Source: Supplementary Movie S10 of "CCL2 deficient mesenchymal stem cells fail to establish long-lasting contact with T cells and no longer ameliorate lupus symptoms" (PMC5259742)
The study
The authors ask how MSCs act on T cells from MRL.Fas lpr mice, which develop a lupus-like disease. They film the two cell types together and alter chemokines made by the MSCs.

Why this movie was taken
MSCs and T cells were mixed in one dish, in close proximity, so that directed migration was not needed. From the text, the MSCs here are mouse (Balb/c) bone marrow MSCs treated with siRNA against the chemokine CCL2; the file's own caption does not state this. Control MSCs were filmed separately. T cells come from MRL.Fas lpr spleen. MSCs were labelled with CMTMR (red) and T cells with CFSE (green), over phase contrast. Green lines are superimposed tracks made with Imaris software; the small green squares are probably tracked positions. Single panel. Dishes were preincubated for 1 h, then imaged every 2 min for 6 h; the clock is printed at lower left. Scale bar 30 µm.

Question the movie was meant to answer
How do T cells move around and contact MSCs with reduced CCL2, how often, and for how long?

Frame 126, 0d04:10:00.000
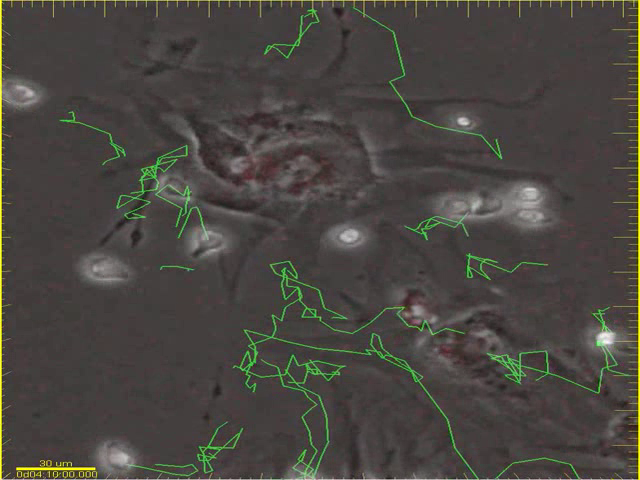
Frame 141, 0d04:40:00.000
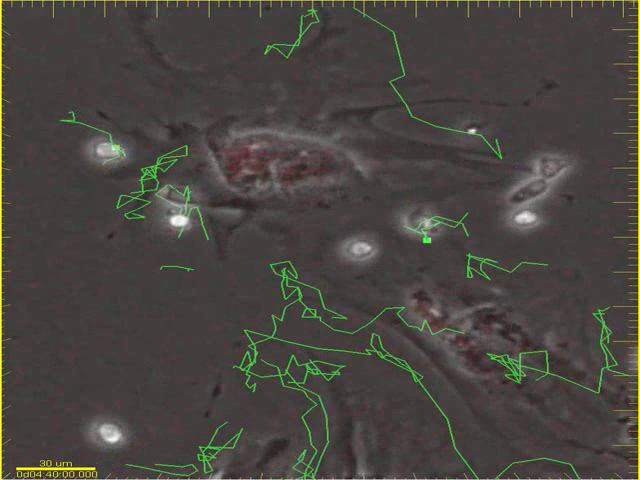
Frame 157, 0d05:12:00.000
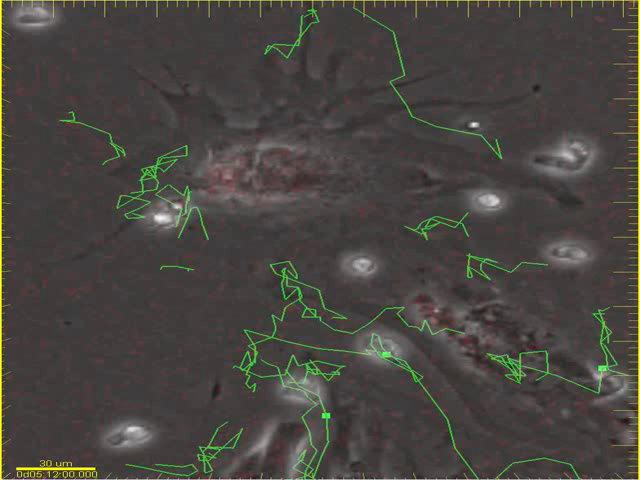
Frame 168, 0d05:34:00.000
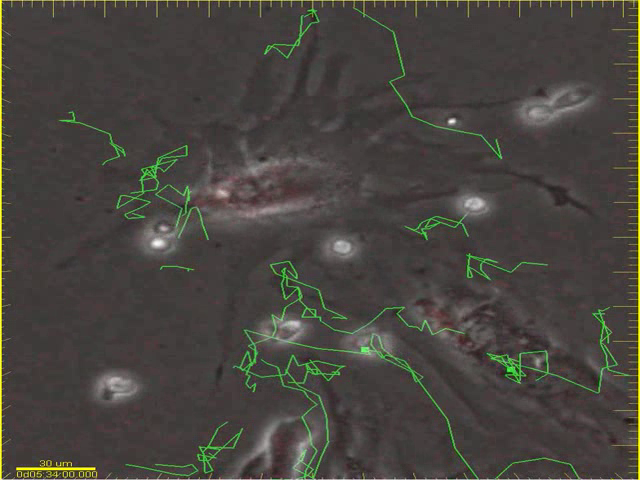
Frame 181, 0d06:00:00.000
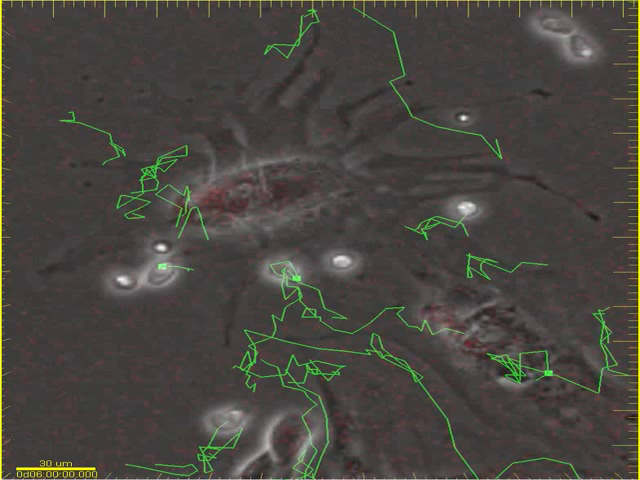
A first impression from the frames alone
A tracked lymphoid cell becomes optically lost inside the outline of the CCL2-reduced MSC and stays there for about 40 min. The cell is phase-bright as it approaches along the field edge. On crossing the MSC border (about 5:12-5:18) it loses its halo. Its marker then shuttles within a small area over the MSC body until the end, and a rounded phase-dark body appears there near 5:50. Loss of the halo with continued confined movement fits a cell squeezed under the MSC (pseudo-emperipolesis), or less likely taken into it, better than one crawling on top, where other cells stayed bright. Lymphocytes are known to crawl beneath stromal cells in other cultures. Here it would mean that an intimate form of contact persists despite reduced CCL2 (if the knockdown worked), and that contact scored in phase contrast misses it. Flattening on the upper surface, or a marker that followed MSC texture after the cell was lost, remain alternatives.

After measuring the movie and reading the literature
T cell turns dark, roams within stem cell's outline
In one film, one T cell loses its bright halo when it reaches a mesenchymal stem cell, and a dark body then keeps moving within that cell's outline for about 46 minutes, most likely because the T cell squeezed underneath, as blood cells do in other cultures.

What cannot be settled comes first. The film has no z-stack, no MSC membrane label and no T-cell dye usable at this late time, so the vertical position of the cell is inferred. The case is one T cell on one MSC in one dish, with no independent repeat in five other movies.

What is seen is real. A T cell patrolling the right edge is phase-bright until frame 156 and partly so at 157 (5:12). One frame later only two slivers of light remain at the border of the lower MSC. Bright pixels drop from 247-363 to 4-49, near the 5-15 of the empty region. Later a rimmed round dark body is visible at frame 170, an oval at 175-178, and a dark body with a bright crescent at 181. The wide-field movie S9 shows the same dish and no cell leaving.

Motion supports this, with limits. After correction for jitter, the median step doubles (2.03 to 4.05), and 17 of 23 steps exceed the earlier 95th percentile, but only 6 exceed the earlier maximum. The large earlier spikes, at frames 69-70 and 131-132, are whole-image jumps. In frames 169-180 the change is local. In frames 158-168 the rest of the MSC was active as well, and the dark body is indistinct then, so its identity with the entering cell rests on continuity.

The best reading is that the cell slid under the thin MSC edge and crawled there. One other T cell crossed the same MSC body in frames 1-13 with its halo intact. T cells do crawl flattened under endothelium, leukaemic B cells move under marrow stroma, and phase-dark lymphocytes are scored as lying below a layer. A cell flattened on top, one taken inside, or MSC remodelling after the cell was lost remain possible.

Two parts of the first reader's interpretation are not supported. The authors tracked this cell while dark, reconnected broken tracks by hand and counted contacts above 6 min, so it was probably scored. And nothing ties the event to CCL2: about 46 min, cut off by the film's end, is close to the 39 min mean for knockdown MSCs. The paper speaks of movement on the MSC surface; Figure 6 and Figure S4 show tracks, number and duration, not vertical position.

In the controls and human-MSC films I sampled, T cells at MSCs stayed bright, but the sampling was partial and my automatic search could not find even the known case. The result is a single new example of a known lymphocyte behaviour. Counts with z-resolution in control and knockdown dishes would decide whether it matters.

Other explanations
1. Flattened on the upper surface, about 15%. For: T cells can spread thin; only n = 1 bright comparison cell. Against: loss within one 2-min frame at the border. Not excluded without z data.
2. Inside the MSC (true emperipolesis or uptake), about 8%. For: rounded, rimmed body at f170 and f176-178. Against: quick shape change and excursions suit a free crawling cell; optics cannot separate the two.
3. T cell lost, marker and dark shapes being MSC organelles or remodelling, about 12%. For: offset marker, tracks automatic and reconnected by hand, indistinct body f159-167, MSC contraction without a T cell at f88-98. Against: that contraction gave a weaker signal (2.57); coherent rimmed body later; no exit in S9.
4. Focus, drift, bleaching or repeated frames: rejected as the main cause; whole-image jumps explain the pre-entry spikes.

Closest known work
NEAREST, opened: PMC3487834: CLL B cells migrate beneath the murine stromal line M2-10B4 in a standard pseudoemperipolesis assay; cites Burger 1999 for migration beneath bone marrow stromal cells. Same: lymphoid cells under marrow-type stroma. Differs: leukaemic B cells, endpoint counts, no CCL2 change.
Opened: PMC5810271: T cells crawl beneath endothelium, flattened and slower, live. Differs: endothelium, position shown by IRM.
Opened: PMC3878567: phase-bright above, phase-dark below an endothelial layer. Same readout.
Abstract only: PMC5321563, lymphocytes crawling inside liver endothelial cells. PMC4855688, timed T-DC contacts.
LEFT AS NEW: only one live example with a mouse T cell and an MSC treated with CCL2 siRNA.

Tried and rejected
Automatic search for dark, motile, halo-free spots in S9 and S7: hits scored 10-22, the known event 2-4; in S9 itself the event shows only a modest rise over pre-entry values (1.7-4.1 after, 0.7-2.7 at f100-150). Discarded, and counts against strength in the wide field. Numerical registration of S10 in S9 weak (0.42); match made by identical track shapes. Possible second hidden cell, upper MSC, f64-96: MSC folding with a bright bulge, the approaching T cell walks away; not counted. Lower MSC dome, f88-98: no T cell seen entering. CFSE as proof of identity: no green signal evident in late T cells.

